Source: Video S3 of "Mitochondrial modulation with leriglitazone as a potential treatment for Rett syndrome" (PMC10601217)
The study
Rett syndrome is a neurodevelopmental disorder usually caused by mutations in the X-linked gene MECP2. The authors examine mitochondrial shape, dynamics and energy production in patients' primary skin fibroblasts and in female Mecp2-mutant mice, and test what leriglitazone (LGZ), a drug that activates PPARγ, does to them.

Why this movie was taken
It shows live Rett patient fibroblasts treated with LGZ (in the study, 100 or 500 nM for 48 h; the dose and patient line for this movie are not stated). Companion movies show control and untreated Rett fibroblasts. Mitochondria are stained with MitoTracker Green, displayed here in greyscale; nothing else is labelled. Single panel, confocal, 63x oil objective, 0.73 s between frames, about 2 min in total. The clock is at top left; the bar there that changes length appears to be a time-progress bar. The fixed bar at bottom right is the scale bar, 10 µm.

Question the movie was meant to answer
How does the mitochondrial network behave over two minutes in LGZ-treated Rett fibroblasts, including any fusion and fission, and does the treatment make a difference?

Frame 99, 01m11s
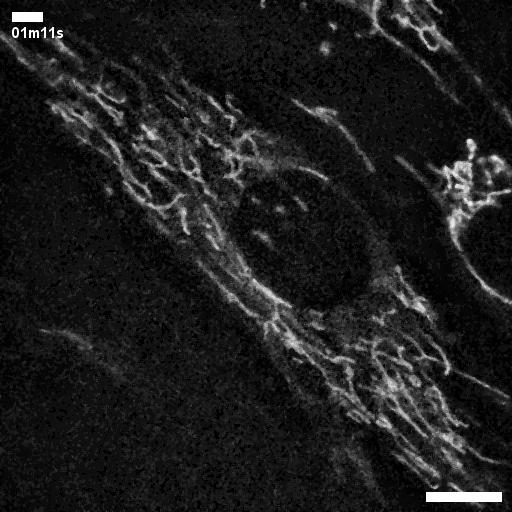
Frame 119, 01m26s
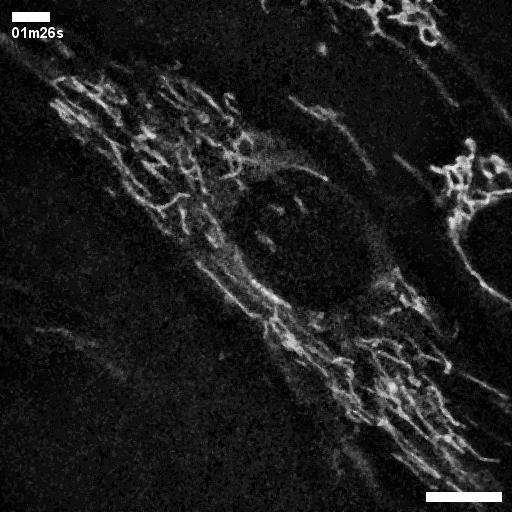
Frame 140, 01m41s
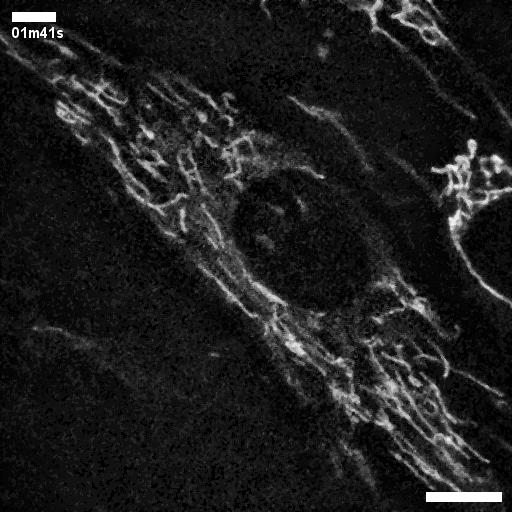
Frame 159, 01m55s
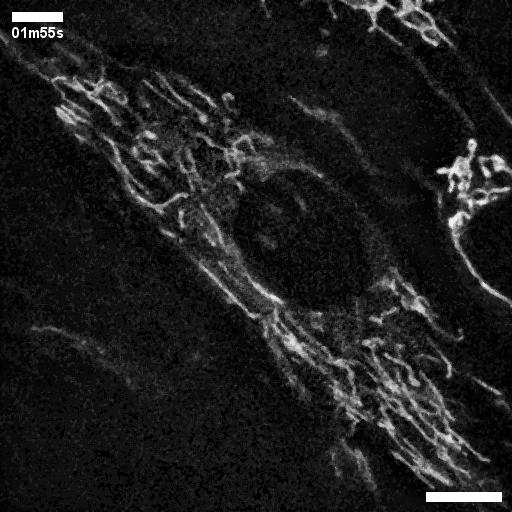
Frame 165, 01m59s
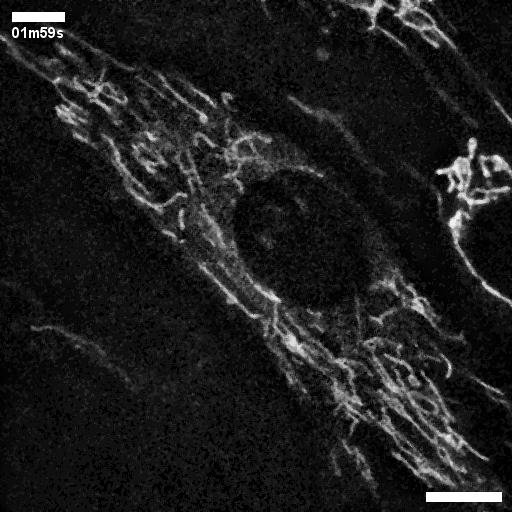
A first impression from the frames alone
A forked tubule stays anchored at one end, stretches to meet a neighbour, holds for about 20 s, then draws back: candidate kiss-and-run fusion. The forked end barely moves while the near end closes a gap of about 1 µm at 79-89 s. The tubule stays joined until about 107 s and then parts near the original contact. Because the fork hardly moves, stretching by a motor or tether and elastic return explains this better than whole-organelle transport. Kiss-and-run fusion is known in other cells. Here docking, overlap and brief fusion remain indistinguishable. If real, it would be a measurable contact lifetime to compare across treatments.

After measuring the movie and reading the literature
A mitochondrion reaches, touches a neighbour, then withdraws
In one living skin cell, a small forked mitochondrion that had been still for over a minute reached about 0.9 µm to touch its neighbour, stayed in apparent contact for about 20 to 25 seconds and drew most of the way back; the images fit touching without merging somewhat better than true fusion, but cannot prove either.

First, what could not be tested: transfer of matrix protein, outer-membrane continuity, depth and microtubules. The movie has one dye and one plane, so fusion and mechanism remain open. Everything below rests on one clear event in one cell.

The event is real. A short forked mitochondrion in the lower-right lobe lies about 1 µm from a paired strand. Its tip is still (4.24±0.08 µm) for 79 s, advances about 0.9 µm in 6 s, meets the strand, stays joined from about 88 to 109 s, parts within about 0.1 µm of where it met, and is about 70% back when the movie ends. The fork hardly moves. Drift is within about a pixel and no frames repeat.

The first reader favoured stretching and elastic return. A fixed amount of dye would then thin out along the older part. The gap gained 1849 units, but the rest changed by -17 [-399, 422] against the early baseline and rose against the later one. Stretching is not supported in plane; part of the tubule may have tilted into focus, as nearby structures do.

Fusion is not shown. The brightness rise was mostly complete before the junction filled, so it is not shared content. During contact the junction stayed darker than its sides: only 1 of 78 stable branch points and 0.8% of 511 ordinary points had as deep a mean dip. Against this, two of five blocks fall within the tubule's own variation, and up to 6.4% of controls match in a single block. I put docking without fusion at about 57%, kiss-and-run fusion at 23% and overlap or focus change at 18%.

All 106 candidates from a transient-bridge screen were viewed. The main movie gave this event, one weaker and one ambiguous among 35; control and Rett gave no clear match among 71. Most were judged from three frames, with one field per condition, so this says nothing about treatment.

The paper reports pooled fission:fusion ratios, with no significant LGZ effect, and no single contacts. The nearest opened work already describes kiss and run in HeLa and MEF cells, and extending, retracting tubules are known. What remains is one well-timed example of known behaviour. The deciding test is photoactivated matrix GFP with fast z-stacks during such a contact.

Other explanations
1) Kiss-and-run fusion, about 23%. For: junction largely fills, about 20 s hold, parting at the same spot, dip shallow in two blocks, known in other cells. Against: dip deeper than at nearly all stable junctions; brightness gain comes before the junction fills, so is not evidence of content exchange.
2) Focus change or overlap with no membrane contact, about 18%. For: total brightness rises with no part dimming; the shaft faded and recovered; nearby structures enter and leave focus. A persistent dip fits this too. Against: progressive in-plane advance, halt at the neighbour's edge, progressive withdrawal; local sharpness steady.
3) Elastic stretch of a pinned tubule (a mechanism, compatible with contact of any kind). For: fork barely moves. Against: constant dye predicts a loss of about 1850 from the rest; measured -17 [-399, 422] or a gain. Not excluded if combined with focus change.
4) Drift, splicing or noise, under 2%.

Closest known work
Nearest opened: PMC3359327 (passages). HeLa and MEF mitochondria show fusion followed by fission, 'kiss and run', in about a quarter of sequential events, one example fusing at 15 s and splitting at 60 s, checked in 3D. Same: meet, join, part within tens of seconds. Different: 15 s sampling in the example, no tip kinetics, no Rett cells.
PMC10215794 (opened, passages) and PMC7478960 (opened, passages): mitochondrial tubules extend and retract, driven by KIF5B on microtubules, and may fuse or form 'kissing junctions'. Different: usually thin new tubules; here a short end with about 0.9 µm travel.
PMC9626967 (opened, passages) cites Liu 2009: transient fusions are nearly half of fusion events and exchange matrix. Liu 2009 itself (PMC2771091) was not available.
PMC4929004 (abstract only): mitofusin docking ring in yeast mitochondria in vitro.
Left as new: only one timed example at 0.73 s in a patient fibroblast.

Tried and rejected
Upper-left lobe viewed first and is not the described place. Drift, repeated frames and saturation rejected. Dye gain as proof of fusion rejected: it precedes junction filling. Constant-dye stretch not supported in plane. Dip control widened to stable branch points and ordinary points. All 106 screened candidates viewed, 36 in five frames and 70 in three; closer looks at control (391,222), Rett (180,209), main (473,164) and Rett (36,346) gave no clear match. First script failed on an import. No rate comparison between conditions: one field each.

